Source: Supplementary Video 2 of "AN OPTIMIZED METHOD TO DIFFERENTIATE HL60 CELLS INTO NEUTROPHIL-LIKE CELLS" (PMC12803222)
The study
The authors treat the human promyelocytic leukaemia line HL60 with DMSO, all-trans retinoic acid (ATRA), or one after the other, and compare the shape and functions of the resulting cells.

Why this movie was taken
It compares migration after two treatments. Top row: DMSO (1.3%, 6 days). Bottom row: A1D4 (250 nM ATRA for 1 day, then 1.3% DMSO for 4 days, in reduced serum with insulin, transferrin and selenium). Columns, left to right: fMLF (a formyl peptide), LTB4 (a lipid) and IL-8 (a cytokine). Hoechst-stained cells were loaded in wells cut in an agarose gel, with chemoattractant in a neighbouring well 2 mm away, so that a gradient forms; cells can move beneath the gel. Wells and gradient direction are not labelled in the frames. Live widefield imaging, 10x objective. Purple circles mark detected nuclei; trailing coloured lines are software cell tracks (the colour scale is not given in the movie). The printed clock runs from 0 to 60 min. Scale bar 200 µm.

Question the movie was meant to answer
How do cells from each treatment move in the presence of each chemoattractant, and do the two treatments differ?

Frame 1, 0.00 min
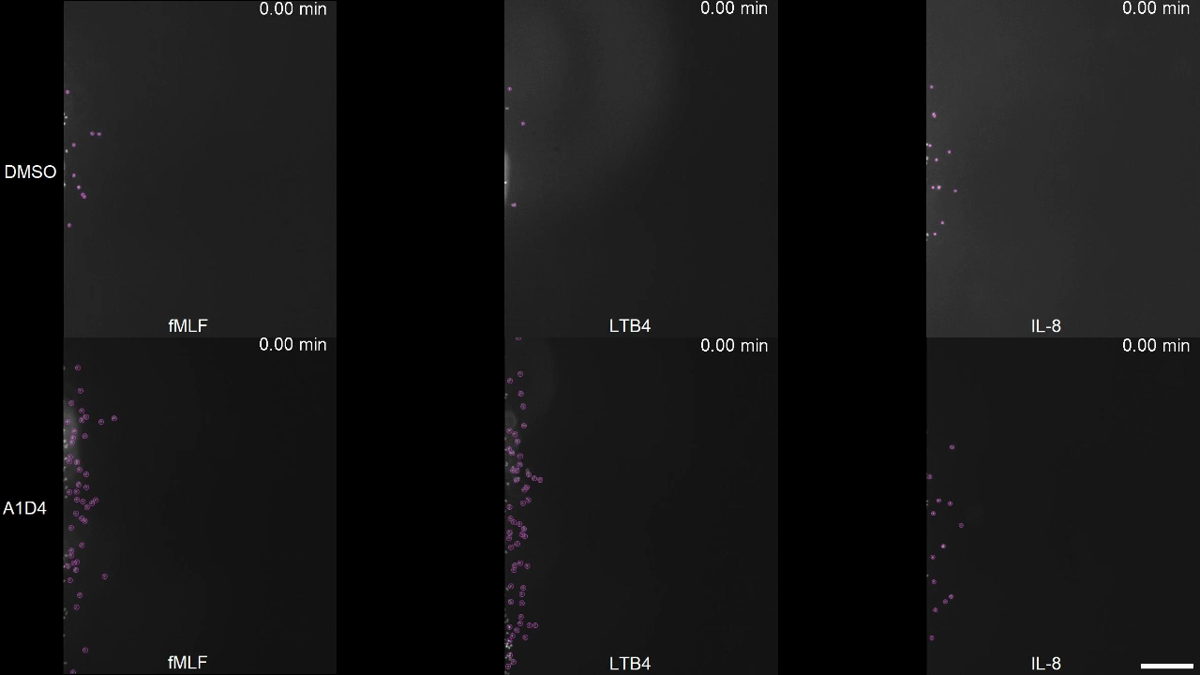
Differentiated HL60 cells stand in for neutrophils here, crawling through the tight space between agarose and the surface below. In neutrophils, fMLF is sensed mainly by FPR1, LTB4 by BLT1, and IL-8 by CXCR1/2, although HL60-derived lines express FPR1 well but lack CXCR1 (PMC6090850), so IL-8 is probably read mainly through CXCR2 here. These receptors signal through Gi to drive Rac- and Arp2/3-dependent actin growth at the front, while RhoA and myosin II contract the rear. Differentiation must supply both the receptors and this motile machinery, so the experiment asks whether DMSO and A1D4 cells differ in how many migrate, how fast and how directly. A1D4 also changes the medium: replacing serum during DMSO differentiation can itself raise FPR1 and chemotaxis in a related line (PMC6090850). Hoechst marks only DNA, so each nucleus reports its cell's position, while fronts and tails stay unseen.

At time zero, nuclei sit in a band along one side of each field, probably next to the cell well, with open territory beyond. A few cells lie up to roughly 200 µm in, so some may have entered before recording began. A1D4 cells already far outnumber DMSO cells in the fMLF and LTB4 fields, with dozens against about a dozen or fewer, but both IL-8 groups are sparse. Earlier emigration or uneven loading could explain this, so later head counts alone will not prove better chemotaxis. No tracks exist yet, so speed and direction are still unknown.

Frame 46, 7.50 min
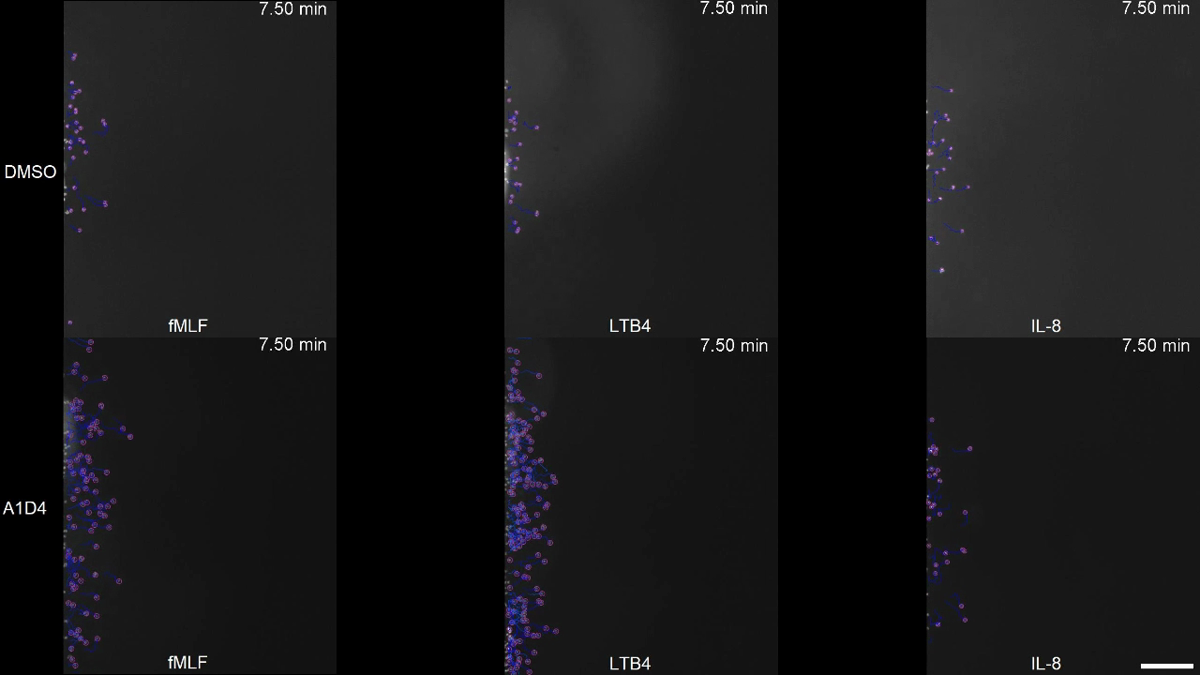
Cells of both treatments are now crawling into the open gel, and more keep entering from the band side. This continuing entry fits emigration from a neighbouring cell well. A1D4 cells pour in most heavily toward LTB4, then fMLF, with only dozens under IL-8; DMSO groups rise from about a dozen or fewer to roughly 20-30 per field.

Where leading nuclei can be matched, they advance about 50-85 µm in 7.5 min, or roughly 7-11 µm/min, in both treatments. So the early gap is in how many cells enter, not clearly in how fast the leaders crawl. Greater receptor expression or readiness to squeeze under agarose could explain A1D4's larger influx, but uneven loading is still possible.

Many tracks run outward, as expected if Gi signalling is biasing the actin-rich front up-gradient. Yet cells spreading randomly from a crowded edge would also move outward, so chemotaxis is not yet proven.

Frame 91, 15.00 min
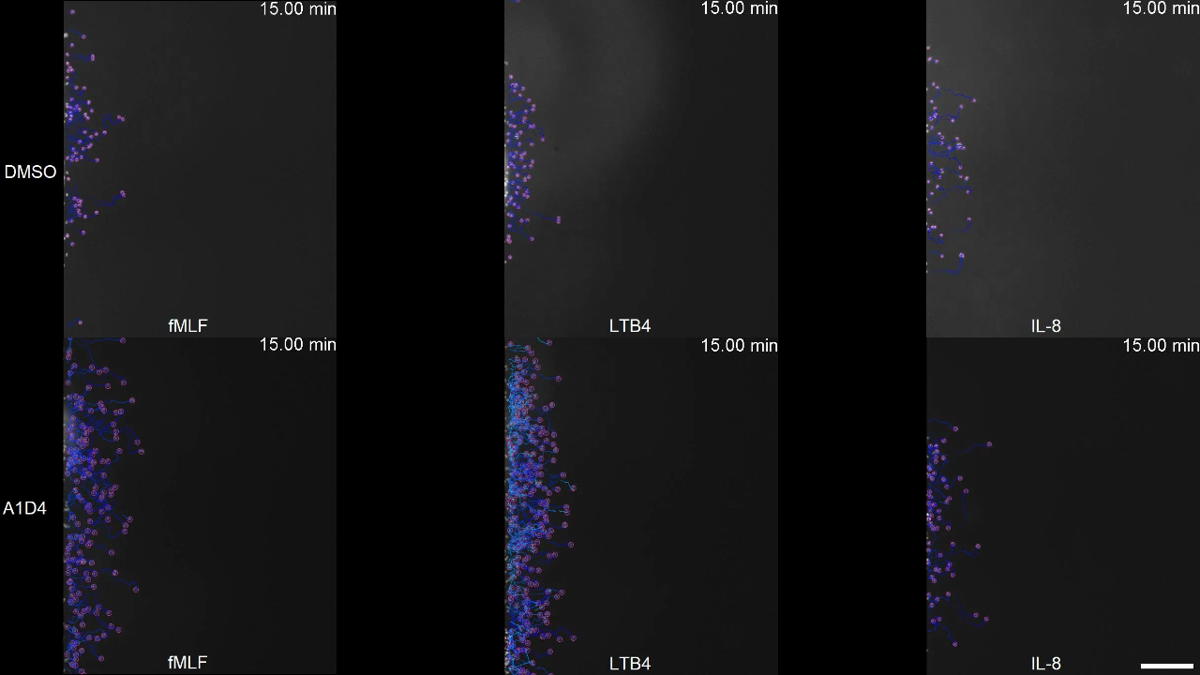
Cells of both treatments keep crawling deeper while fresh cells enter behind them, so the population now stretches out between leaders and a crowded entry zone. Most matched leaders gain about 45-85 µm, or 6-11 µm/min, much as before. Two A1D4 cells under fMLF, starting just behind the front, do better, running almost straight for about 120 µm (16 µm/min). Such runs suggest stable polarity, with Rac-driven actin growth held at one end, and the long, mostly outward tracks of leading cells agree.

DMSO counts at least double in fMLF and LTB4, so these cells respond too, but A1D4 still dominates: well over a hundred cells pack the LTB4 edge. Many there remain close to the entry, with tangled tracks, probably from recent arrival, crowding or weaker guidance. Neutrophils also release LTB4 themselves as a secondary gradient that widens recruitment (PMC8262914), which might amplify entry, but nothing here tests that.

Under IL-8, head counts stay similar between treatments. The two foremost A1D4 cells advance about 75-85 µm, whereas the DMSO front gains only about 20 µm as more cells catch up to it. With so few leaders, this hints at a difference but does not establish one.

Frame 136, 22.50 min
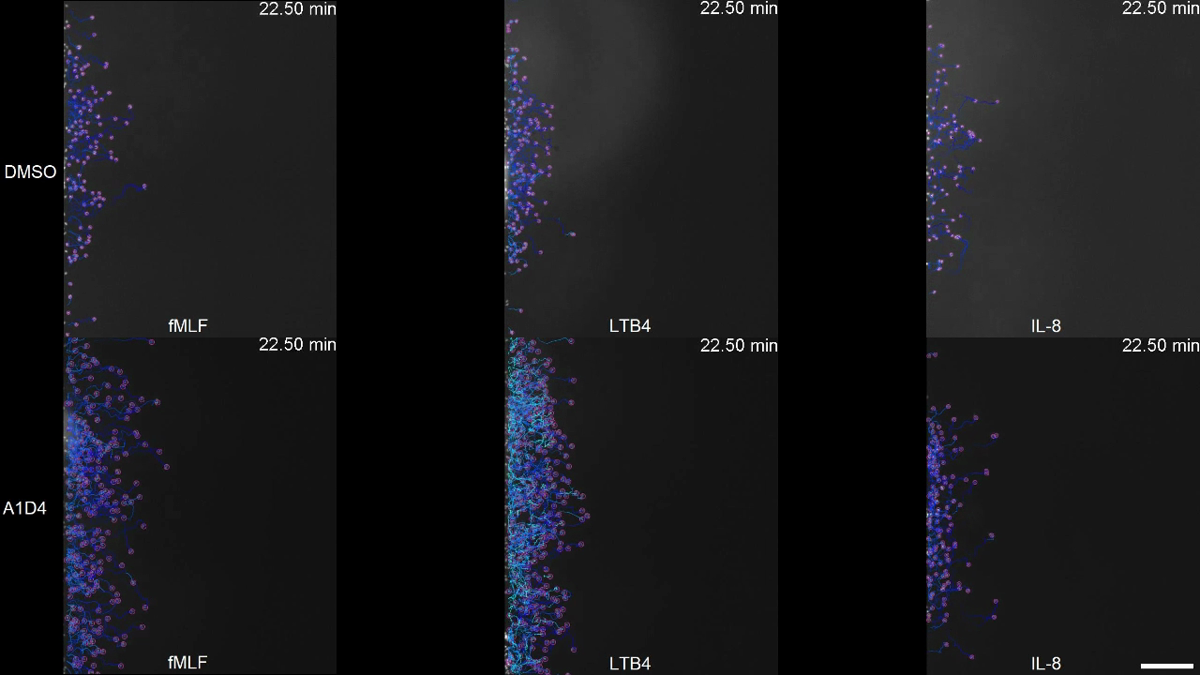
Recruitment and forward progress are separating. A1D4 cells under LTB4 remain by far the most numerous, yet their front gains only about 50 µm (7 µm/min) and reaches roughly 310 µm in. Leading A1D4 cells under fMLF, though fewer, gain about 85-105 µm (11-14 µm/min) and reach nearly 390 µm. In neutrophils, fMLF is an "end-target" cue that overrides LTB4 and IL-8 when they compete (PMC5342050). Each field here holds one added attractant, so that hierarchy cannot by itself explain the difference, but stronger FPR1 signalling may sustain polarity better. Differences in gradient shape or starting position could also explain this. Tangled tracks among A1D4 cells near the LTB4 entry suggest frequent turning, perhaps from crowding or locally weak guidance.

DMSO cells keep entering too, and their fMLF leader gains about 85 µm, so their motile machinery still works well.

Under IL-8, the earlier hint of faster A1D4 leaders does not hold: the DMSO front gains about 90 µm, while the A1D4 front gains only about 20-30 µm. This is partly a matter of heading, since one leading A1D4 cell gains about 35 µm outward but roughly 65 µm sideways. Other A1D4 cells accumulate near the entry and now appear to outnumber DMSO cells.

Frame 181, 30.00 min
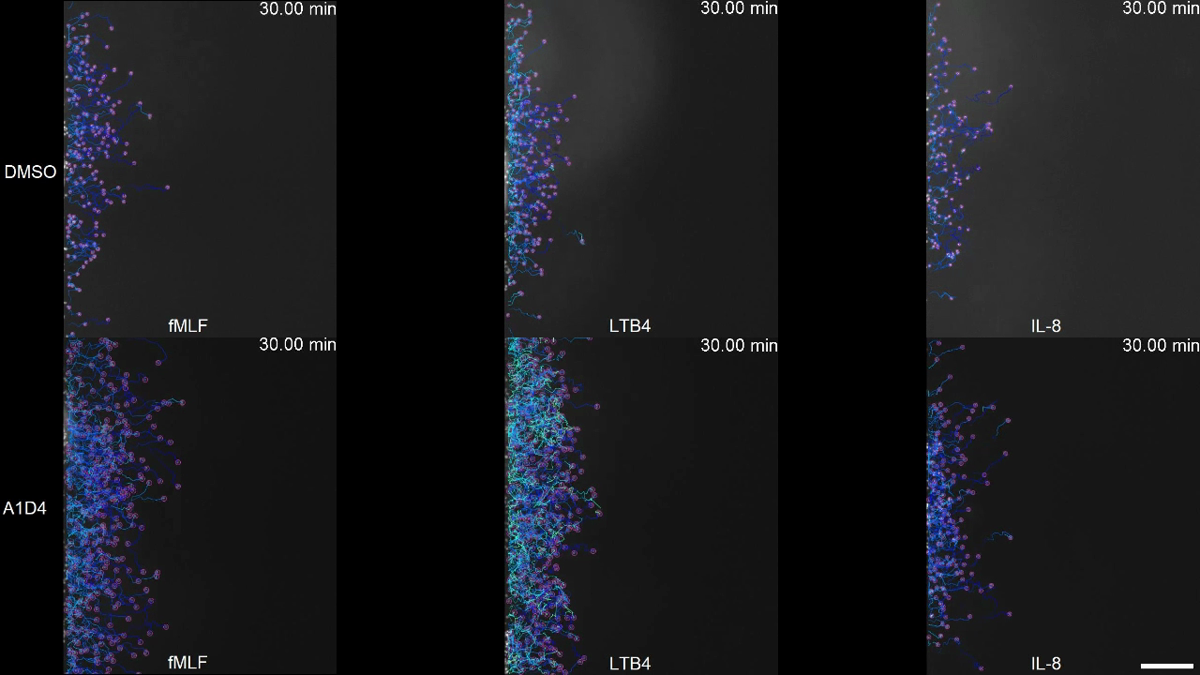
Cells of both treatments keep their motile machinery running, but their steering now varies from cell to cell. Under fMLF, one A1D4 leader holds an almost straight course for about 90 µm (12 µm/min), while the former leader gains only about 45 µm outward and drifts a similar or greater distance sideways. That cell did not stop; its actin-rich front probably reoriented through uneven receptor signalling, collisions or random turning. The DMSO leader also advances straight, about 90 µm, so persistence under fMLF is not unique to A1D4.

Under LTB4, the A1D4 front still gains about 50 µm (7 µm/min), behind which tangled tracks have spread deeper as the crowd fills in. The leading DMSO cell loops and gains only about 40 µm, so turning is not purely a crowding effect.

Under IL-8, A1D4 leaders gain roughly 55-75 µm and draw level with DMSO at about 325 µm. Their earlier lag was therefore temporary, and A1D4's clearer advantage remains recruitment, not leader speed.

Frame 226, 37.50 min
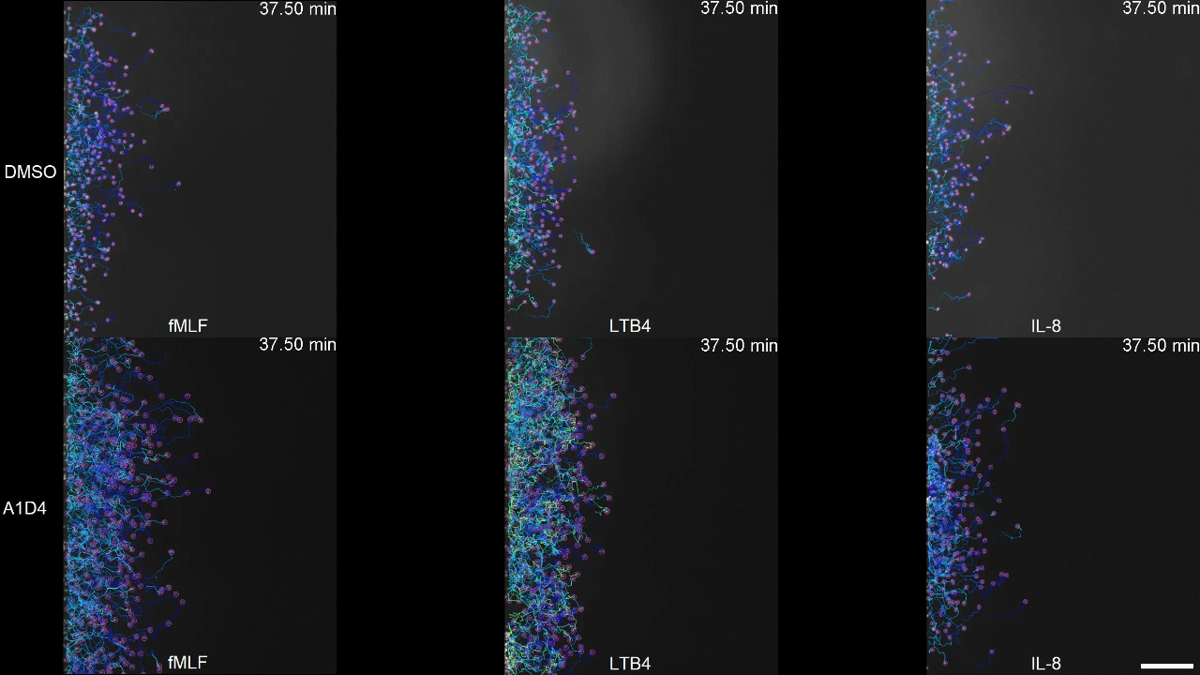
Under fMLF, A1D4 cells now pull ahead in reach as well as numbers. Their new leader crawls almost straight for about 115 µm (15-16 µm/min) without a visible pause, reaching roughly 560 µm, with several others strung out behind. Its Rac-driven front and contractile rear are probably staying aligned through sustained FPR1 signalling. The former leader gains about 65 µm outward, but curves a similar distance sideways as its outward progress slows. The DMSO leader gains only about 45 µm and reaches 450 µm. This qualifies my earlier view that A1D4's advantage lay mainly in recruitment, although a larger crowd also raises the chance of including an exceptional cell.

Numbers alone do not set reach. The larger A1D4 crowd under LTB4 extends to only about 420 µm, its front still gaining roughly 50 µm, so BLT1 signalling or the gradient itself may sustain outward movement less well.

Under IL-8, the DMSO front gains about 75 µm to 400 µm. The A1D4 front gains about 60 µm to 380 µm, but A1D4 cells travel obliquely: leaders also move 50-60 µm sideways, and nearly nine in ten cells ahead of the crowd drift toward the same side. A shared slant points to a common cue, such as a gradient tilted relative to the well edge, rather than to each cell losing its way. A1D4 cells also crowd the entry, and no speed advantage appears.

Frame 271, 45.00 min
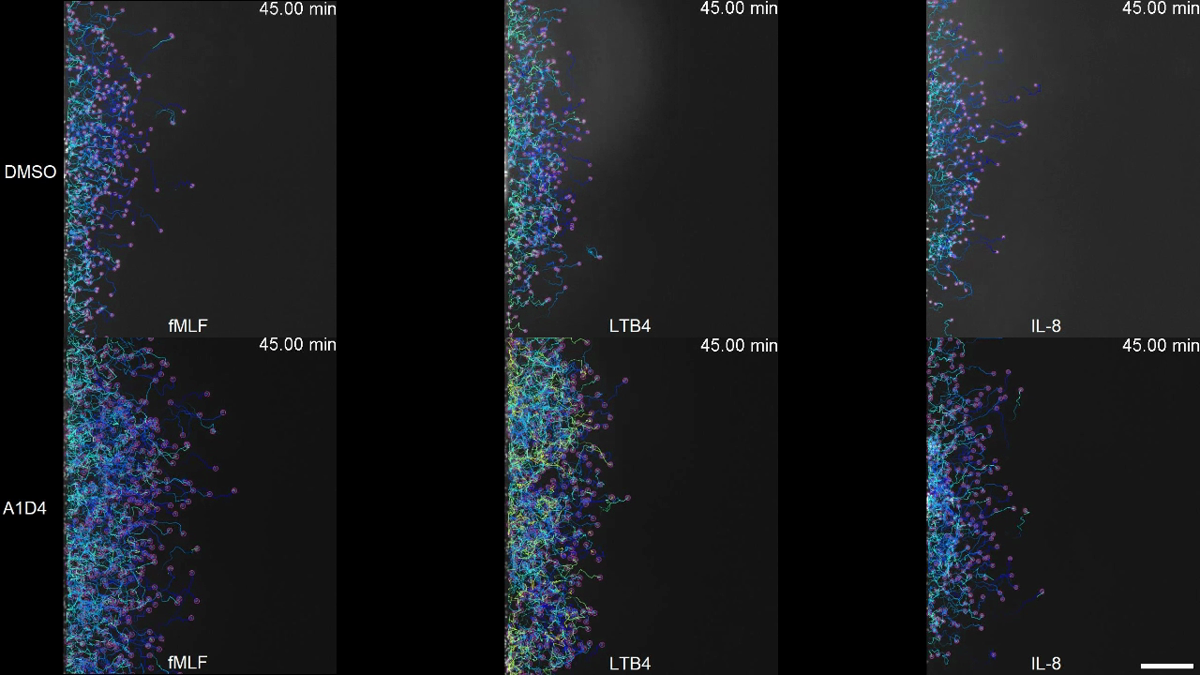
Cells of both treatments can still crawl fast, and how far they get now depends on keeping one heading. Under fMLF, the foremost A1D4 cell adds another 100 µm or so (13 µm/min), nearly straight, reaching about 650 µm. Its former rival gains roughly 60 µm, mostly early, then almost stalls, so its front-rear polarity has probably weakened or is being rebuilt. The DMSO leader adds only about 50 µm, yet DMSO cells behind it travel 90-100 µm, some along oblique paths, so their actin machinery is not slow. Close to ten A1D4 cells now lie beyond the DMSO leader, making one exceptional cell a poorer explanation, though the larger crowd still counts.

Under LTB4, one leading A1D4 cell moves at least as far sideways as outward, and the leading DMSO cell circles nearly in place. A shallow gradient or fading receptor sensitivity could each loosen steering.

Under IL-8, one leading A1D4 cell gains about 60 µm while two others gain 15-30 µm outward and nearly 60 µm sideways. All three slant the same way, as do about seven in ten A1D4 cells ahead of the crowd, so this is more likely a shared tilted cue than lost steering. DMSO cells near the front gain 15-65 µm, and the two fronts stay close.

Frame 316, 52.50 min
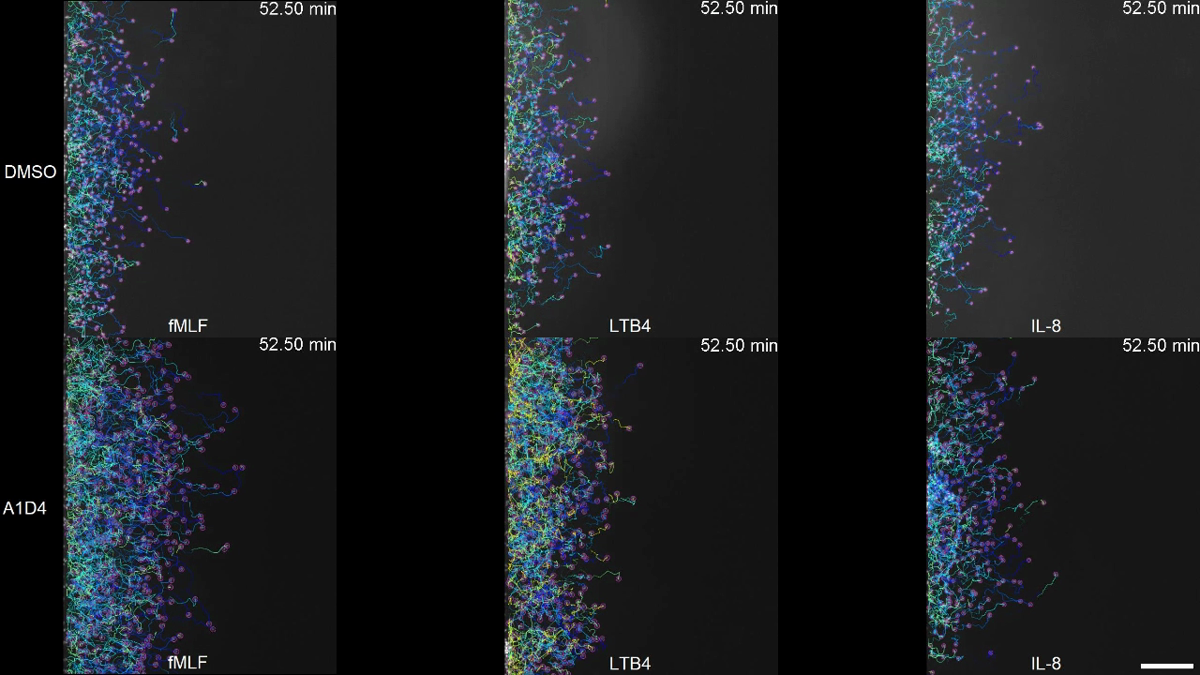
A1D4 cells under fMLF are still motile, but their foremost cell loses its heading rather than its ability to crawl. It gains only about 35 µm outward while drifting about 90 µm sideways, so its actin-rich front has probably reoriented and its long straight run has ended. A follower gains about 75 µm and almost joins it, and another A1D4 cell crawls steadily and straight for about 95 µm (13 µm/min). The front's advance has slowed, to near 685 µm, while the ranks behind fill in.

DMSO cells share this capacity: one covers about 105 µm mostly outward, although the leader adds only about 50 µm. Their motor is probably intact, and the gap lies largely in how many cells leave and hold course.

Under IL-8, three A1D4 leaders advance about 50-75 µm, the foremost to nearly 490 µm, still slanting to the same side as most cells behind them. Their course is oblique but sustained. The DMSO front barely moves near 430 µm because its leader turns about 70 µm sideways while a follower gains nearly 60 µm to take its place, so this small new gap reflects heading, not failing motility. Under LTB4, the A1D4 front reaches about 515 µm, its leader moving obliquely.

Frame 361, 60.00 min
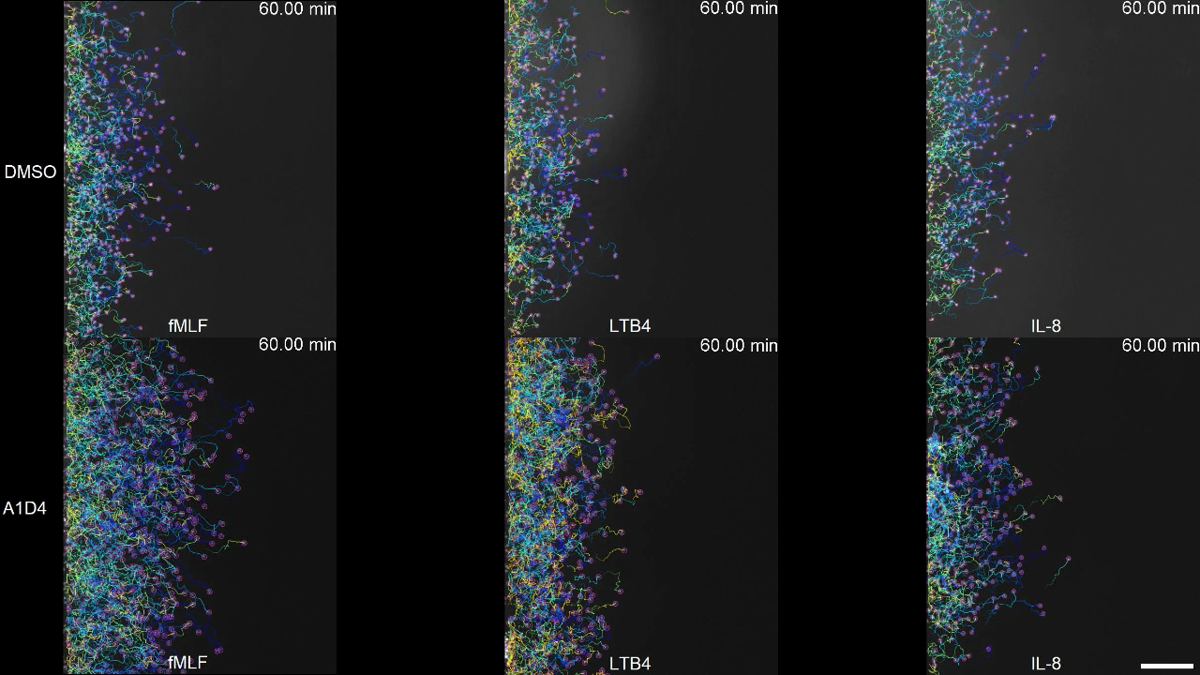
By one hour, cells of both treatments are still motile, so receptor signalling and their actin-myosin machinery have not obviously failed. Under fMLF, the long-time A1D4 leader meets its follower, then retreats roughly 40 µm back toward the entry before turning outward again. Contact may have triggered the turn, but its return suggests that an outward cue still steers it. A second cell advances about 60 µm, mostly early, to roughly 725 µm, and a third crawls about 65 µm almost straight (9 µm/min) to nearly 700 µm. Frontline cells thus take turns, probably as individual polarity lapses and recovers.

DMSO cells match this pace: one covers about 80-90 µm (11-12 µm/min), and their leader reaches about 590 µm. The DMSO IL-8 front, nearly stopped before, gains about 50-55 µm to 490 µm, against 550 µm for A1D4, whose leader keeps the same slant as most cells around it. Under LTB4, both fronts gain about 65-70 µm, reaching roughly 585 µm (A1D4) and 465 µm (DMSO), but typical A1D4 cells ahead of the crowd now gain only about 20 µm outward in 7.5 min.

Overall, A1D4 cells recruit more heavily, most clearly to LTB4 and fMLF, and reach farthest under fMLF, where well-separated cells also crawled slightly faster over the hour (median about 10.7 against 9.4 µm/min). Without a no-gradient control or matched loading, better chemotaxis by A1D4 cells remains unproven.

